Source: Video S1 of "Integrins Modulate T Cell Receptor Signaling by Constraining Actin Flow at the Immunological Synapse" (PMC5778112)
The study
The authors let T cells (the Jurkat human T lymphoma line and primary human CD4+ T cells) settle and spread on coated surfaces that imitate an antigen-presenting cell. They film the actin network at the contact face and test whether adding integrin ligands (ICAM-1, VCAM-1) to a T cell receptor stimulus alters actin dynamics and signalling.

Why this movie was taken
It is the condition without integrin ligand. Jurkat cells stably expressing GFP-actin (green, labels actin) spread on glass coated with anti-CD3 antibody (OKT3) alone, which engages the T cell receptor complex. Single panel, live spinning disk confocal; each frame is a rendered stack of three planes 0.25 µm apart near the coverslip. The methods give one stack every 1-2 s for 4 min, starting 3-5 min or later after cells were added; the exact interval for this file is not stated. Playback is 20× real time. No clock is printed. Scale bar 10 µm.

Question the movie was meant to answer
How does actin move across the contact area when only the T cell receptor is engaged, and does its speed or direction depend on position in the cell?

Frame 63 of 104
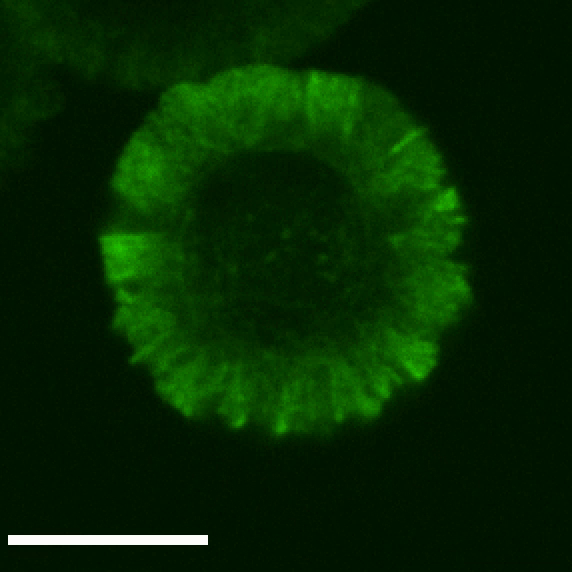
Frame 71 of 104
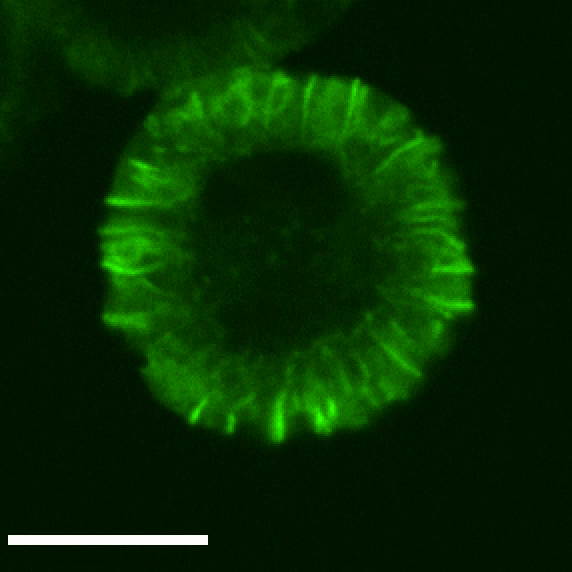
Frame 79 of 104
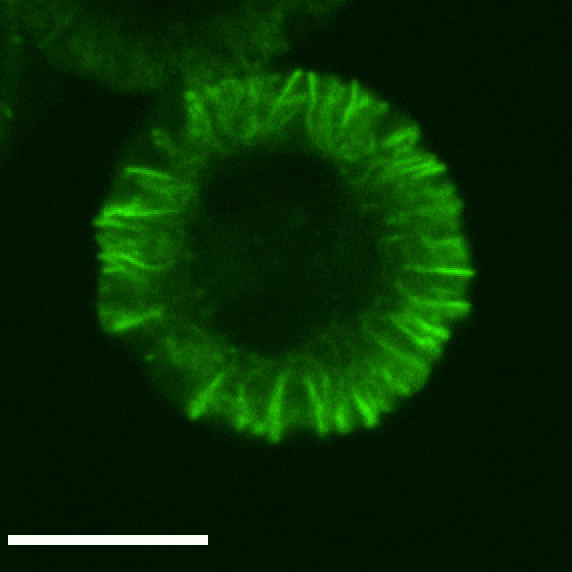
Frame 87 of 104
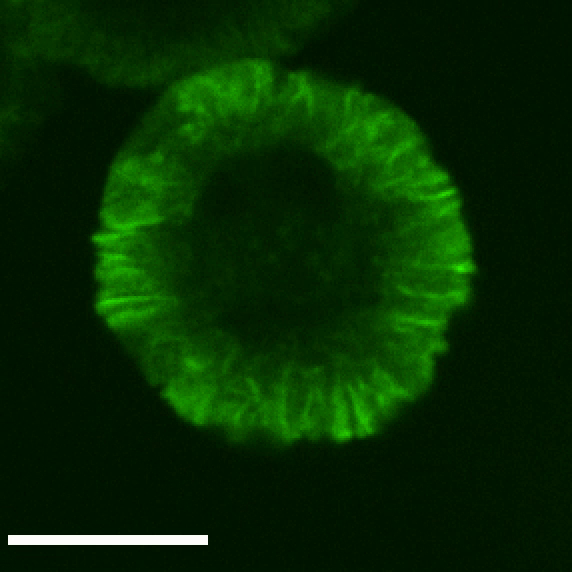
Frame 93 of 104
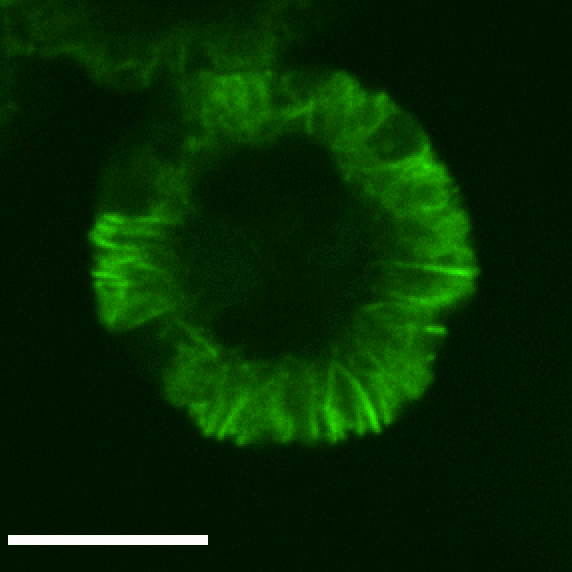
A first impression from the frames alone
Emptied and filled sectors meet abruptly at radial bundles. Seen: at frames 62-71 an actin-poor wedge borders a dense block along a sharp radial line, where bundles later lie. At frames 92-98 the same flank is cut off along a bundle, with dense network on one side and haze on the other. The first gap at frames 26-33 is also bordered by bundles. Inference: bundles or the folds containing them may block lateral spread of WAVE2/Arp2/3 activity, or pin the membrane so one sector lifts without the next. This would make the ring a set of semi-independent compartments. The bundle may instead be just the exposed side of a surviving block.

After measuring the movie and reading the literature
Actin ring gaps partly follow focus, not fences
In one spreading T cell, dark sectors of the edge actin ring end abruptly on only three of eight borders, five of eight borders move sideways by 9 degrees or more, and two large gap episodes vanish when focus resets, so the movie does not show that actin bundles divide the ring into compartments.

No z-stack or membrane marker exists for this movie, so height and cause are inferred. Everything below concerns one cell, four gaps and eight borders.

A T cell spread on anti-CD3 makes a ring of actin that flows inward and carries radial bundles. The first reader saw sectors go dark with borders at bundles and proposed that bundles fence off compartments.

The dark sectors are present: top at frames 24-34, a thin left wedge at 62-68, two broad left gaps at 90-99. Three of eight borders are abrupt and five graded. The observation is partly right.

The fence idea fails its test. Five of eight borders move 9 degrees or more and one passes a ridge. Borders lie no nearer to pre-existing ridges than randomly rotated borders (p = 0.47-0.80). The test sees borders within 2 degrees but not at 3, so weak pinning stays possible. One border of the surviving left block, near 201 degrees, does stay within 2 degrees of an earlier ridge; the other stops 4.5-5.5 degrees from one.

Focus changes repeatedly. Both large episodes end when the centre brightens again, at frames 33-35 and 98-100. Gaps then rise two- to nearly four-fold in two frames, at 98-100 in three non-adjacent groups of bins. Flow of about 0.15 um per frame cannot refill 2.5-3 um that fast. The first reset is not a splice; at the second a time jump is not excluded. I infer that thin sectors leave the optical section while raised ones remain.

Focus is not the whole story. Centre texture was low by frame 18, before the top gap opened at 23, and was as low near frames 50-57 and 72-82 without such deep gaps. Inner gap edges move with the flow, and remnants persist after refocus. Some real local loss or thinning is therefore likely. The thin wedge appears in basal focus; its flanking bundles approach and it closes.

By eye, the matched Jurkat control shows no deep fenced sectors (0 of 1). One primary T cell shows brief dark wedges, the ICAM-1 cell patchy clumps, and two VCAM-1 cells neither.

Figure 1 and the passages read measure flow against radius, not sectors. The nearest opened paper, PMC4167701, concerns fibroblast adhesions. Nothing new is established. Verdict: real but mixed borders, gaps exaggerated by focus, compartment reading unsupported.

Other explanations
1. Bundles or folds block lateral spread (first reader), about 7%. For: the lower-left near border (1 of 8) stays within 2 deg of a ridge seen before the loss, and the upper-left right-hand border stops at 159-162 deg, 4.5-5.5 deg from one. Against: 5 of 8 borders move 9 deg or more, one passes a ridge, and borders are no nearer to ridges than chance. Low power: n = 8, blind beyond about 3 deg.
2. Mainly a real local stop in assembly followed by inward clearance, the bundle being only the exposed side of the surviving block, about 22%. For: inner edges follow flow; the gap opens later than the texture drop; equally high focus at other times shows no deep gap. Against: refill in one or two frames coincident with focus resets (2 of 2).
3. For the wedge only (1 of 4 gaps): flanking bundles approach each other, 155 and 170-175 deg at frame 60, 160 and 168 deg at frames 74-76, one ridge at about 166 deg by frame 82. Seen: approach and closure. Untested: cause. Both flanking ridges at 154-155 and 170-175 deg existed before the wedge was deepest, so bundles are near its sides, but they move.
4. Dropped or spliced frames as the main cause, about 3%. Unlikely at 33-35. At 98-100 the azimuthal pattern correlation is 0.14 against 0.79 usual for two frames, so a time jump there is not excluded, and the fast-refill argument is firm for 1 of 2 resets only.

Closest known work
Nearest opened: PMC4167701 (passages around keywords): fibroblast lamellipodia advance and retract locally at filopodia shaft adhesions, which reduce ruffling locally. Same: local edge behaviour linked to bundle positions. Different: integrin adhesions, fibroblasts, no test of bundles as sector walls. What is left as new: nothing established; only an untested possibility in one block of one cell.
Not opened, abstract openings only: PMC7296148, lateral drift and collision of actin bundles, close to the converging bundles at the wedge; PMC4956410, calcium and WAVE2 at the T cell synapse; PMC8553091, model of flow, arcs and microspikes. PMC7148296 was opened through a wrong id and is irrelevant. Five queries only, so failure to find a direct test is weak evidence.

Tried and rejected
Two earlier contours were misplaced and discarded; a check is used. My first version of this report said both borders of the left block lie beside pre-loss ridges; by a check only the 201 deg border is within 2 deg, the 161 deg one is 4.5-5.5 deg away, and it first crossed a ridge. Corrected here. I also lowered the focus explanation from 75% to 65%, because low centre texture near frames 18-22, 50-57 and 72-82 came without gaps this deep. In frames 20-37 the lower-left sector correlates only 0.46 with the proxy. In 12 of 36 bins (frames 86-104) and 16 of 36 (frames 20-37) the correlation is 0.1 or lower, but many ungapped bins are high, so correlation is supporting evidence only. Saturation: the floor of about 0.6% is probably the scale bar. Slow bleaching cannot give sudden returns.

